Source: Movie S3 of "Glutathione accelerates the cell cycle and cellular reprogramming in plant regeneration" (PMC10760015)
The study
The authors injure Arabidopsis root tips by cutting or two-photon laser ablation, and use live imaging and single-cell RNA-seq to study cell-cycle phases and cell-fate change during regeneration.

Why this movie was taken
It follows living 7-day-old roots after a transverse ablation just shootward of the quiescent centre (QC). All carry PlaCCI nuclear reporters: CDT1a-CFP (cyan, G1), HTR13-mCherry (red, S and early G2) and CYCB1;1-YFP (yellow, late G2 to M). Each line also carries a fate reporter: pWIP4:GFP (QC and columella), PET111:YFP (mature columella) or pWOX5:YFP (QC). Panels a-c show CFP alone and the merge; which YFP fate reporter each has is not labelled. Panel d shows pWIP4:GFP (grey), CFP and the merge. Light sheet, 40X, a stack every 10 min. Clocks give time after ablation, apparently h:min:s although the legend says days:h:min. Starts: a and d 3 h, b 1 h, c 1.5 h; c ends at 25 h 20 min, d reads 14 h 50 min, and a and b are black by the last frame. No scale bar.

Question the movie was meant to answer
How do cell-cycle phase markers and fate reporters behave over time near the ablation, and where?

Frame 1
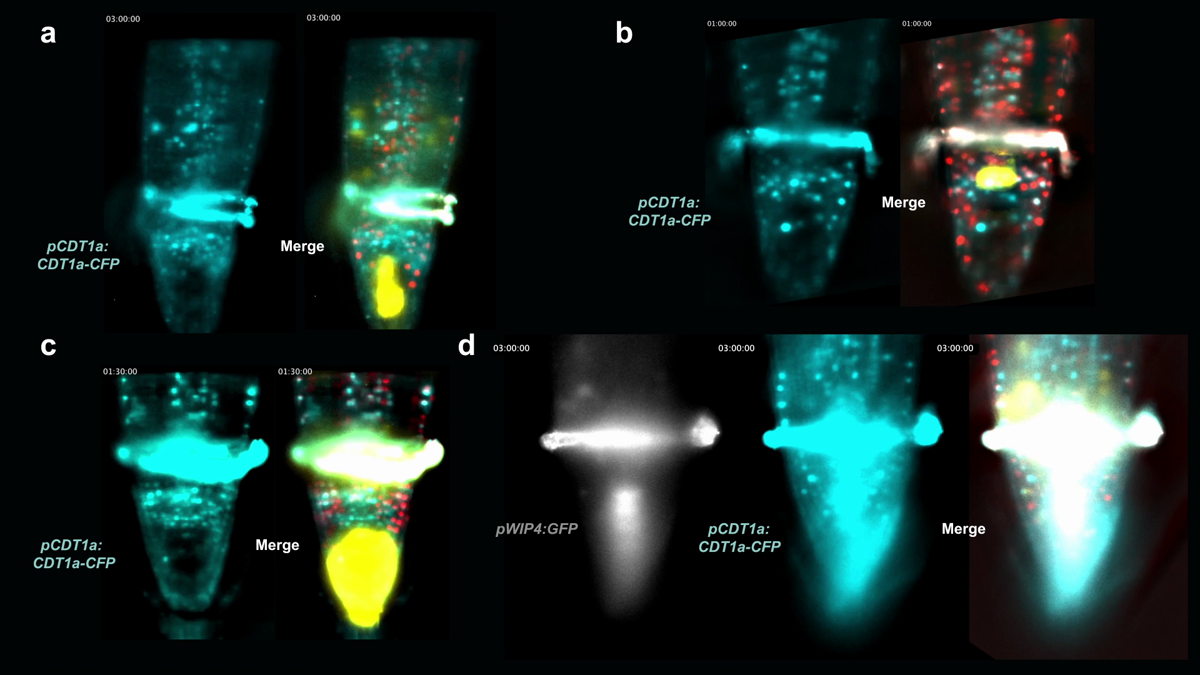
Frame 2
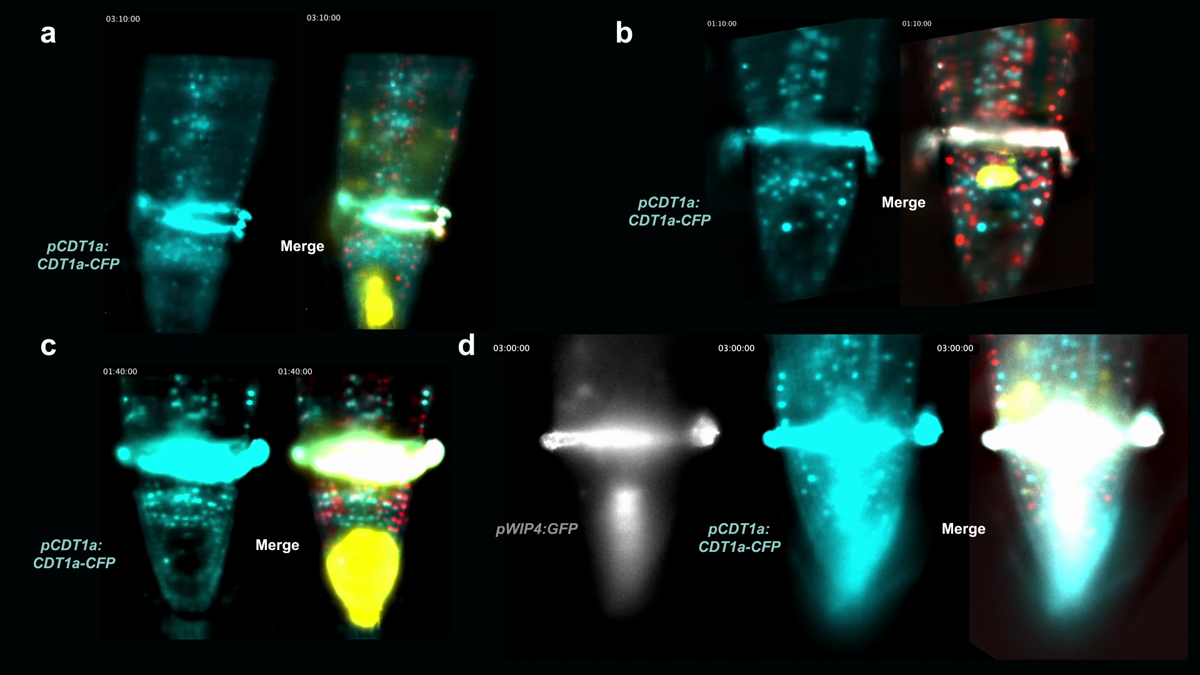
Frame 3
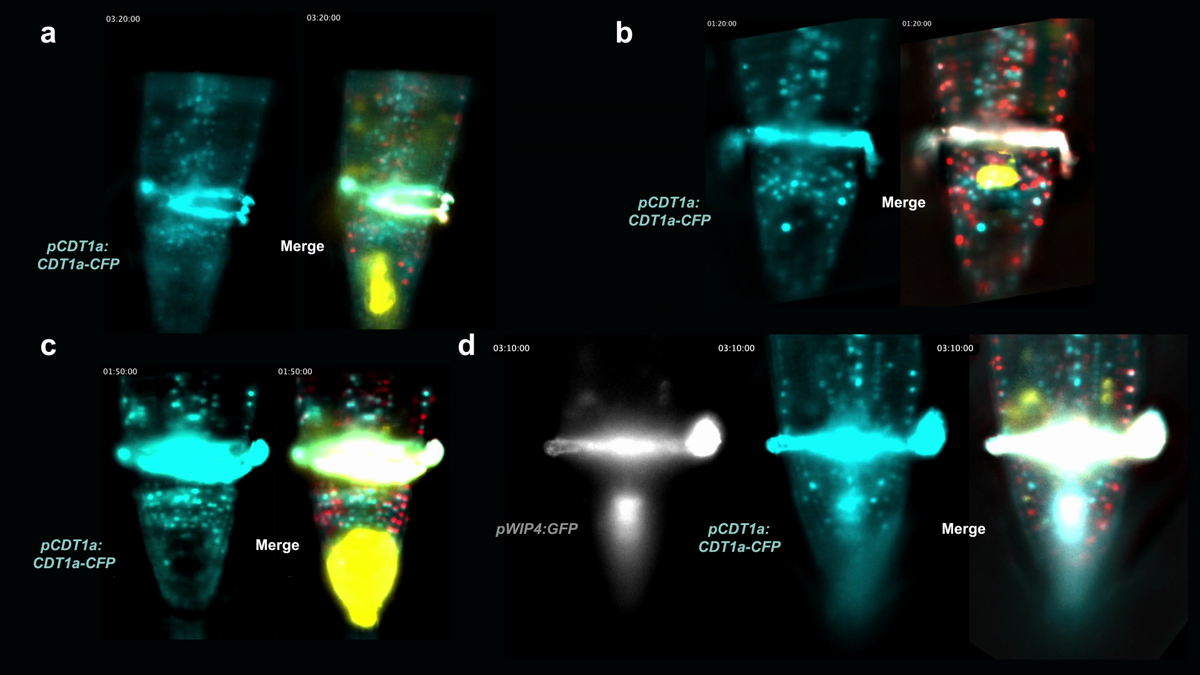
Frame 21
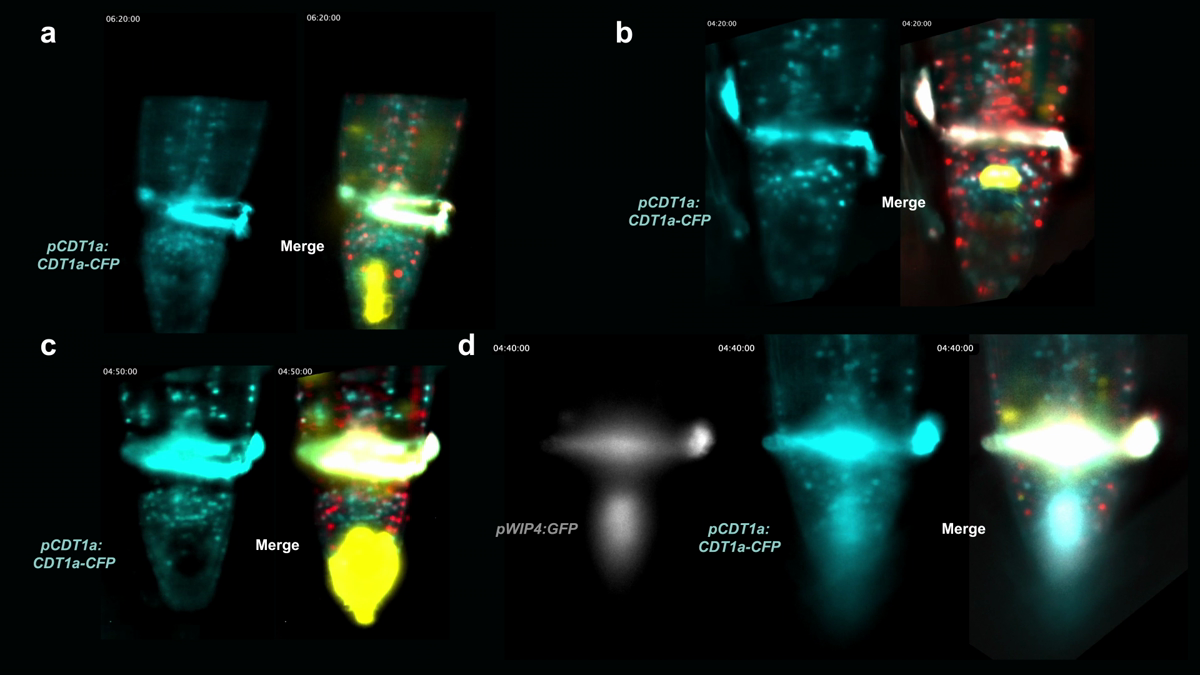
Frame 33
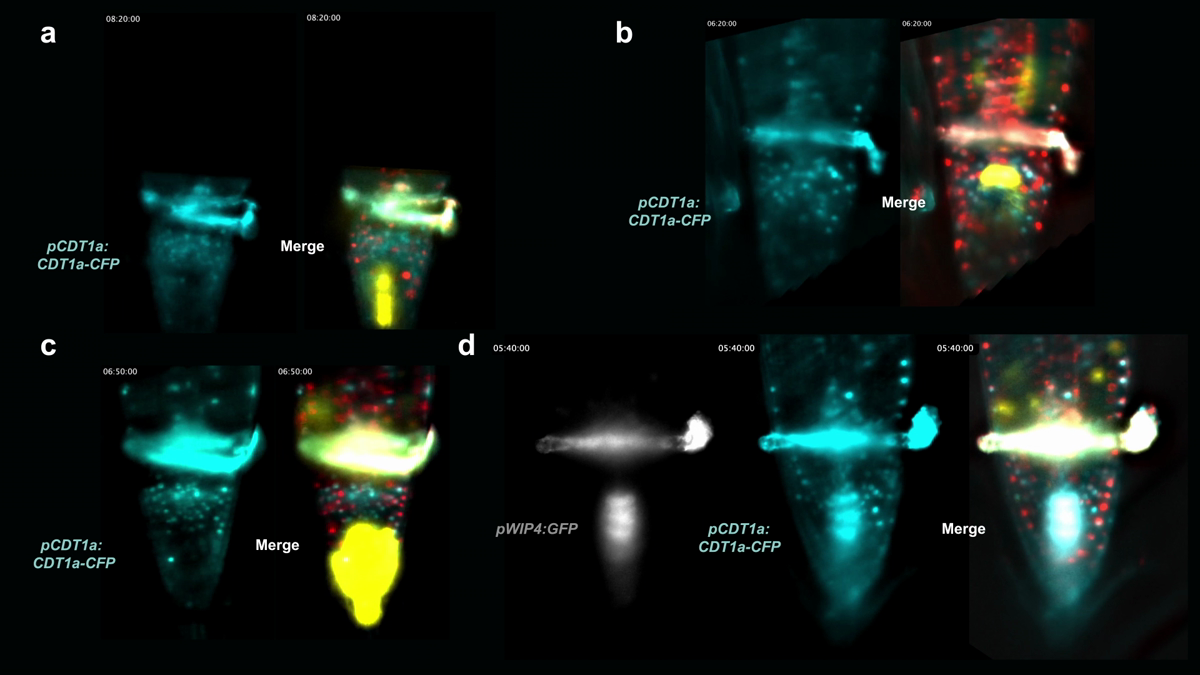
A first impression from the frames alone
A short-lived peak of CDT1a (G1) shootward of the cut is followed by a local collapse just as new YFP appears. Seen: CDT1a nuclei above the wound become conspicuous between about 2 h 20 min and 3 h 40 min, then fade and thin by 5 to 6 h 20 min. Rootward CDT1a falls much less and HTR13 nuclei remain. The first YFP strand emerges at about the time of the loss. Inference: cells near the cut may gather in or prolong G1, then leave it partly together, and G1 exit could precede or permit the fate change. A section shift, with debris entering beside the root near 4 h 20 min, coincides with part of the loss.

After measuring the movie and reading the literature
G1 marker vanishes together above a root cut
In one wounded root, a dozen or so nuclei just above the cut brighten with a marker of the G1 phase and nearly all lose it within about two hours, as an organiser reporter returns beside them; the source paper already reports such a collective exit from G1.

After a plane of cells is killed above the root's quiescent centre, the tissue above builds a new tip. In panel b, the WOX5 root, the first reader saw G1 nuclei above the wound brighten and vanish as new yellow appeared.

Two needed tests are missing or unfavourable. There are no 3D stacks or EdU data to exclude a section shift. And the lost nuclei mostly do not turn red: of 7 that lose CDT1a sharply, one keeps its HTR13 and one gains some briefly, while five show no prompt gain. Entry into S phase is therefore not shown here.

The rise and fall itself is there. Bright nuclei number 7-8 at first, 9-12 from 1:40 to 3:10, and 1 at 4:40. Seven of 12 traced nuclei lose signal sharply between about 3:00 and 4:50. Two do so before the debris while near neighbours stay bright, and nuclei barely move. Three hours after frame 9, 7 of 15 tracked nuclei remain above the wound and 24 of 27 below it.

Some measurements go the other way. Four nuclei drop together at frame 18, 6 of 9 tracker losses fall in the debris window, and red above the wound dips as rootward CFP rises. A tilt may contribute, and may also explain the earlier brightening, which is mainly the same nuclei getting brighter. Uncut roots keep 63 of 86 and 60 of 64 nuclei, so one of the two controls loses many as well. Panel a declines by count, gradually from 5:00 to 9:00, but its tracks do not confirm it; panel d shows no collapse, and c cannot be tested.

New yellow rises at about 4:00 on the right, together with nearby exits, and at 5:10 on the left, after them. The 4-5 h onset of the new WOX5 domain is already published by the same group. Nothing here shows that exit permits fate change.

The source paper reports coordinated G1 exit as a main result, near 6 h and varying by replicate, citing this movie. Figs 3 and 6, which I opened, show it with unablated controls and its loss under glutathione depletion. Those data carry most of my 70% for this explanation. What remains is an earlier exit time and its relation to WOX5 in a single root: low interest.

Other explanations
1. Section shift, tilt or focus change contributing most of the loss: about 20%. For: shared drop at frame 18, 6 of 9 losses with the debris, red falling above while rootward CFP rises, F and J losing both colours, and opposite shootward and rootward changes in frames 5-9. Against: the A/B and E cases before the debris; surviving nuclei keep their places. A tilt could well cause the earlier rise.
2. Ordinary asynchronous cycling in a small sample: about 5%. For: S2a keeps only 63 of 86. Against: S2b keeps 60 of 64; 7 of 15 in panel b.
3. Death or quenching near the wound: about 4%. For: nuclei dark in both channels. Against: HTR13 spots stay at 22-28 in most frames to 33.
4. Bleaching or gain: under 1%. Rootward spots persist; the authors report no bleaching.
5. Growth out of view: under 1% for most nuclei, which move a few px; E and F lie at the edge and could be affected.

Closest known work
Nearest: PMC10760015 (source, opened): the same phenomenon with counts, control and BSO. Left over: an earlier time in the WOX5 root (3-5 h against about 6 h) and the relation to WOX5 in one root.
PMC12183276 (opened, same group): new WOX5 domain begins 4-5 h after ablation, citing Rahni 2024 and Lee 2025, so the YFP timing here is known; no cell-cycle reporter shown in that root.
PMC6506278 (opened): after single-cell ablation a coordinated G1/S transition is not required for restorative divisions; different wound and reporter.
Not opened: Rahni 2024 bioRxiv; PMC12278113, the published version, not in the open collection.

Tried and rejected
Corrected from my first version: "most losses precede the debris" was wrong (2 of 9 by tracker); the 3 h survival figures are 24 of 27 rootward and 63 of 86 in S2a, not 92% and 66%; exit before YFP does not hold on the right side. First CFP box included the saturated wound and was dropped. Drift out of view tested with positions. Tracking in panel a was unreliable. Glare defeated c and d above the wound. Some tracker "survivors" shootward may be relinked weak spots, since the spot count falls further than the tracker shows. Searches found no other paper on a CDT1a peak and collapse above a root cut.

